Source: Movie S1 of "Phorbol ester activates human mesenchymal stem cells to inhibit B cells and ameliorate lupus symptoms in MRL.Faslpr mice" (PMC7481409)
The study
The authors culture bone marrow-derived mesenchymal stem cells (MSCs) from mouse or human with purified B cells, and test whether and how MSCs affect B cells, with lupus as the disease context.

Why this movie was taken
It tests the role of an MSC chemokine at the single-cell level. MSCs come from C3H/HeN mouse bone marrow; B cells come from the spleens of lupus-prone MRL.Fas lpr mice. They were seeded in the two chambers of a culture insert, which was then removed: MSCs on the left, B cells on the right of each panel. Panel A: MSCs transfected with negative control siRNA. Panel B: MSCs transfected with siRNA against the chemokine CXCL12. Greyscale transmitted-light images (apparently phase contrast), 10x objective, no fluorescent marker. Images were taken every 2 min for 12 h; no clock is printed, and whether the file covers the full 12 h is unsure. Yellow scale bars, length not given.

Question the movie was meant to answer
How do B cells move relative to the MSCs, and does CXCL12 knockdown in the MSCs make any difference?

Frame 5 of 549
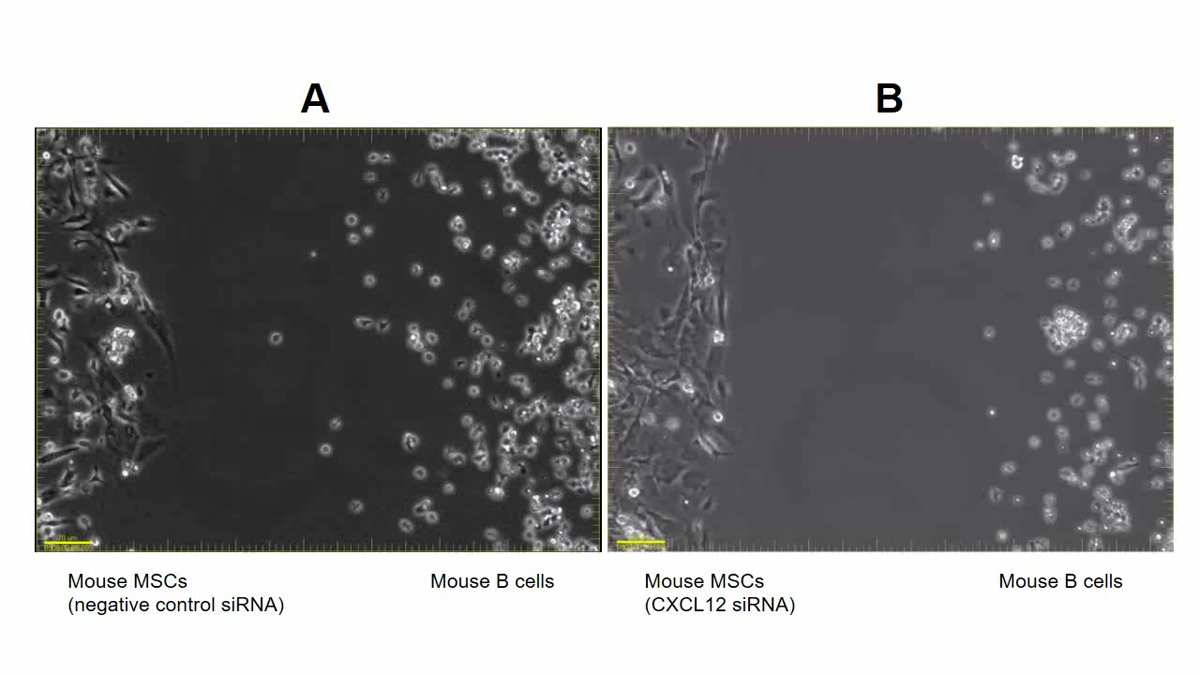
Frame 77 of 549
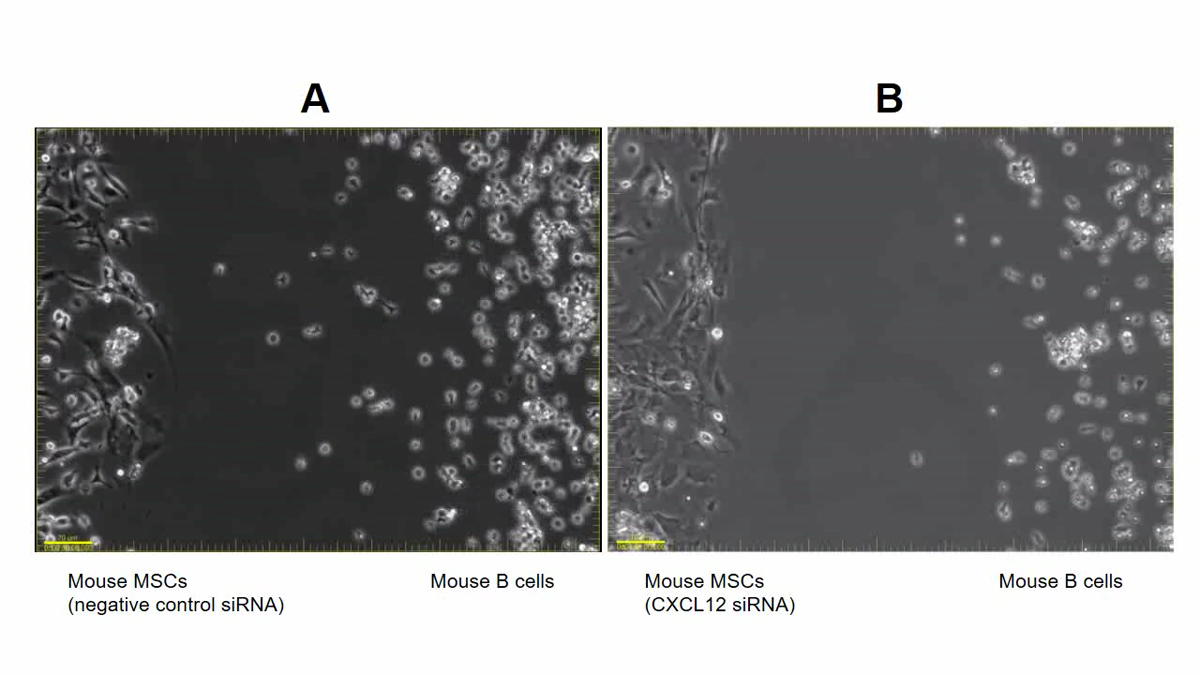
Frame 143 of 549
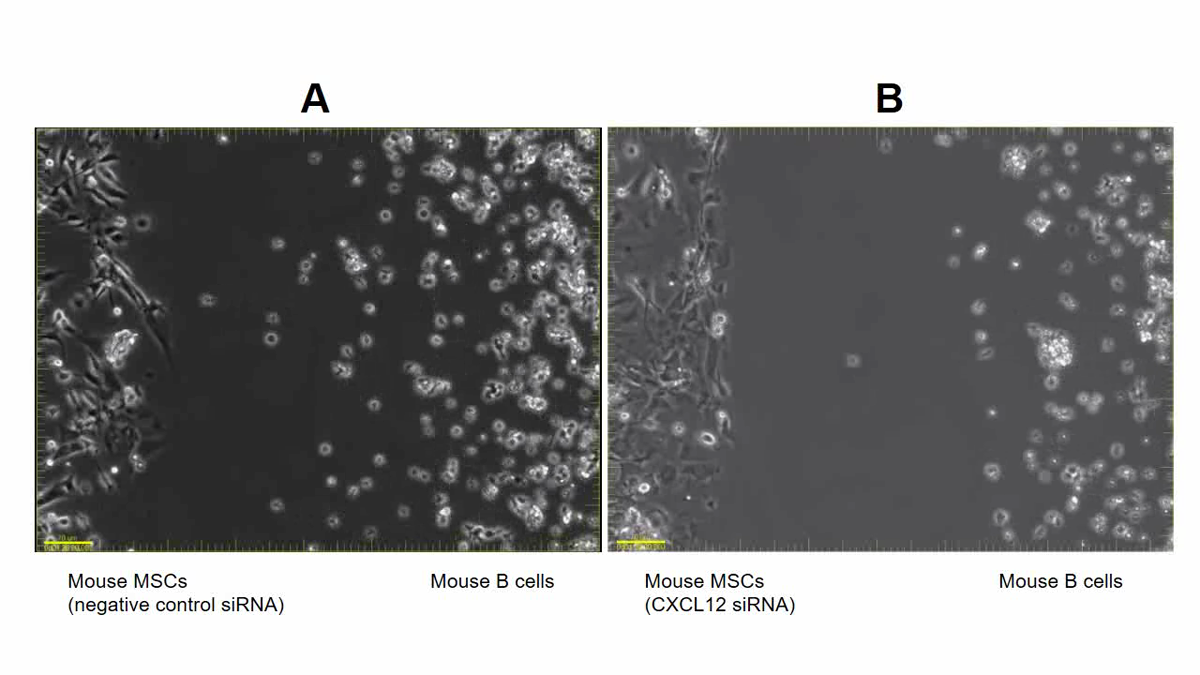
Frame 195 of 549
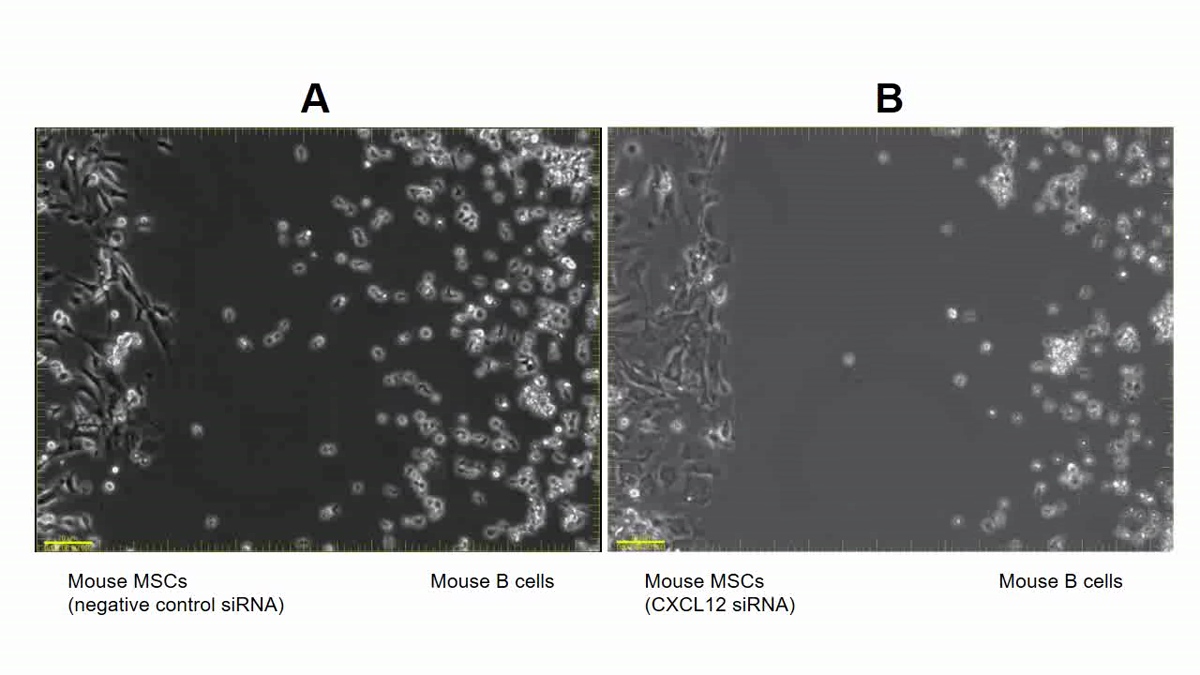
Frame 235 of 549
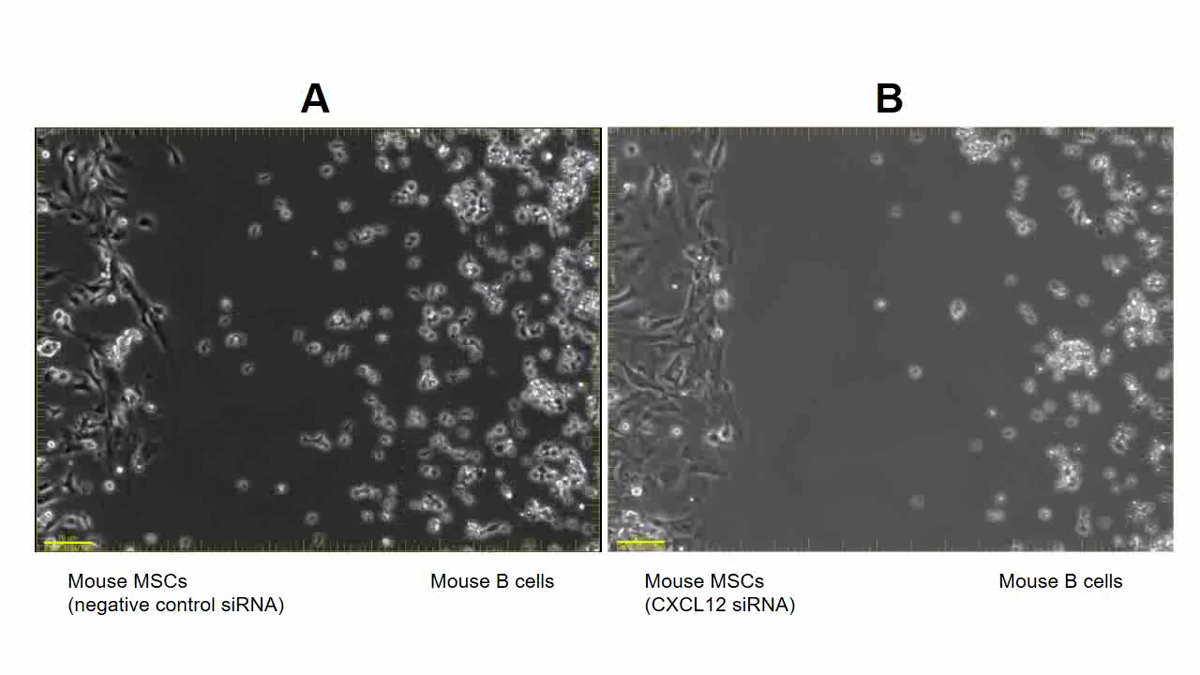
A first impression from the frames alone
Control B-cell spread looks front-loaded and fed from outside the field, like diffusion from a reservoir. By eye, most of the control leading-edge gain is made by about the middle of the movie. Later change is mainly infilling and regrouping, while the dense edge does not become depleted, so cells probably enter from beyond the view. Slowing spread with a replenished edge is expected from random motility out of a crowded reservoir. Steady chemotaxis would more likely keep advancing. This could explain the apparent control advantage without CXCL12.

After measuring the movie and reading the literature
B-cell crowd is replenished; cause of spread open
In one culture beside normal stromal cells, B cells kept filling the gap without thinning out at the picture's edge, as if fed from outside the view, but the slowing is strong only for the first few cells, which had reached the stromal cells, and whether the spread is random wandering or attraction could not be settled.

Two of the tests this finding needs could not be run: counting cells crossing the field edge, and repeating at equal starting density. The third, single-cell drift at matched local density, was run in part and did not decide. There is one culture per condition.

What is seen. Beside control MSCs, detected B cells rise from 113 to 181 while the edge strip stays at 37.5 to 39.8 cells. The edge stays full in 3 of 4 panels measured; in the fourth, S2 CXCL10-siRNA, coverage falls from 0.82 to 0.63. Supply from outside the view is the natural inference, though settling, division or undercounted clumps could contribute.

Front-loading is partly right. The fifth-leading control cell makes all its gain by mid-movie, but is then near the stroma. Behind it, the fortieth makes 66%. The total slows from 17.2 to 9.2 cells/h and the count left of x=378 from 12.8 to 7.8, yet the inner gap only from 6.3 to 5.5. S2 control is not front-loaded. The file holds about 90 distinct images, the S2 clock covers six hours, and the published 9 h control photograph matches mid-movie, so control panel A probably shows hours 6-12. Over 12 h, Fig 2G shows no early-loaded slowing.

Is it diffusion from density alone? Starting from each culture's own profile and boundary, one shared motility without drift loses to separate drifts in 4 of 4 boundary choices, and density-dependent motility also loses. But much speaks against reading this as attraction. Control alone, with motility free and a reflecting stroma, is fitted nearly as well without drift at one boundary (delta AIC 2.3). Separate motilities tie in 1 of 4. A source of cells with no drift fits best in 4 of 4. Tracks show a weak control drift, -0.29+/-0.11 px/step against -0.11+/-0.22, not different; only 51% of 199 long control tracks went toward the stroma, and their vertical displacement (+4.6 px) exceeded the horizontal (-3.0). Isolated gap cells take equal-sized steps in both cultures. The fitted drift exceeds the tracked one about fivefold. The tracks favour slow cells, so neither result is final.

So density alone is disfavoured, not excluded (about 30%), and attraction is not shown. The paper plots box counts and credits CXCL12, supported by transwell data, despite a visible starting imbalance. Reservoir-fed gap closing fitted by diffusion is established; PMC4506581, the nearest paper opened, also leaves chemotaxis unaddressed. What remains is a caution about comparing unmatched cultures.

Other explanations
Probabilities are judgement.
1) Random motility from a reservoir, same in both cultures, density alone (the finding): 30%. For: edge full, total rises, control starts denser and further in, control-alone free-D fit nearly as good as drift at R=400 reflecting, tracks nearly undirected. Against: shared-D and shared D(c) fits lose in 4 of 4 choices; track D too small.
2) CXCL12-dependent directed drift: 22%. For: single-culture control fits 0.26-0.41 px/min (0.38-0.60 um/min), weak leftward tracks, published siRNA and AMD3100 transwell data (Fig 2E-F). Against: no significant difference between cultures in tracks; sparse silenced gap cells show -0.91+/-0.46 px/step, control -0.44 to -0.87; control track drift fades over thirds (-0.91, -0.69, -0.11); 51% leftward.
3) Chemokinesis (higher D in control): 13%. For: separate-D tie in 1 of 4. Against: isolated gap steps SD 6.9/6.1 control (393 of 487 linked) vs 7.0/6.0 px silenced (207 of 219); 8-step D lower in control, 3.3 vs 9.3 px2/min, both selected for easily linked cells.
4) Cells appearing inside the field (settling, division, clumps breaking up): 22%. For: best AIC in 4 of 4. Against: no appearance was watched; uniform source is a fitting convenience.
5) Slow bulk flow: 4%. For: control net dy +4.6 px. Against: stage stable.
6) Mixtures or detection error: 9%.

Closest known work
Nearest opened: PMC4506581 (passages read). Same: gap closing fitted with a diffusivity, cells known to extend beyond the imaged region, chemotaxis explicitly not addressed. Different: PC-3 monolayers, proliferation, no chemokine knockdown, no drift test. PMC7481409 (source, passages read): same experiment and counts, no transport model. Abstract openings only, not opened: PMC4185435, PMC3691172 (spreading rate depends on edge detection), PMC4100022, PMC8430269 (read requested, not returned). Left as new: only the application to this one B-cell/MSC pair, and it gave no settled mechanism. Four searches were run, so absence from print is not established.

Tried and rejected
Linking-free displacement by subtracting y-shifted pairs: lag 0 gave non-zero displacement and simulated drifts of -1.5 and -4 px were not recovered, so rejected. Nearest-neighbour tracks kept, with a simulated no-drift null mostly near zero but -0.93+/-0.44 in one sparse silenced bin; they select slow, unambiguous cells. First clock crops missed it. Stage drift tested and rejected. My earlier wording "density-matched" is withdrawn: the fits use each culture's own start and boundary, and no cultures of equal density exist in the file. My earlier wording that gap counts "hardly slow" is narrowed to x<300.

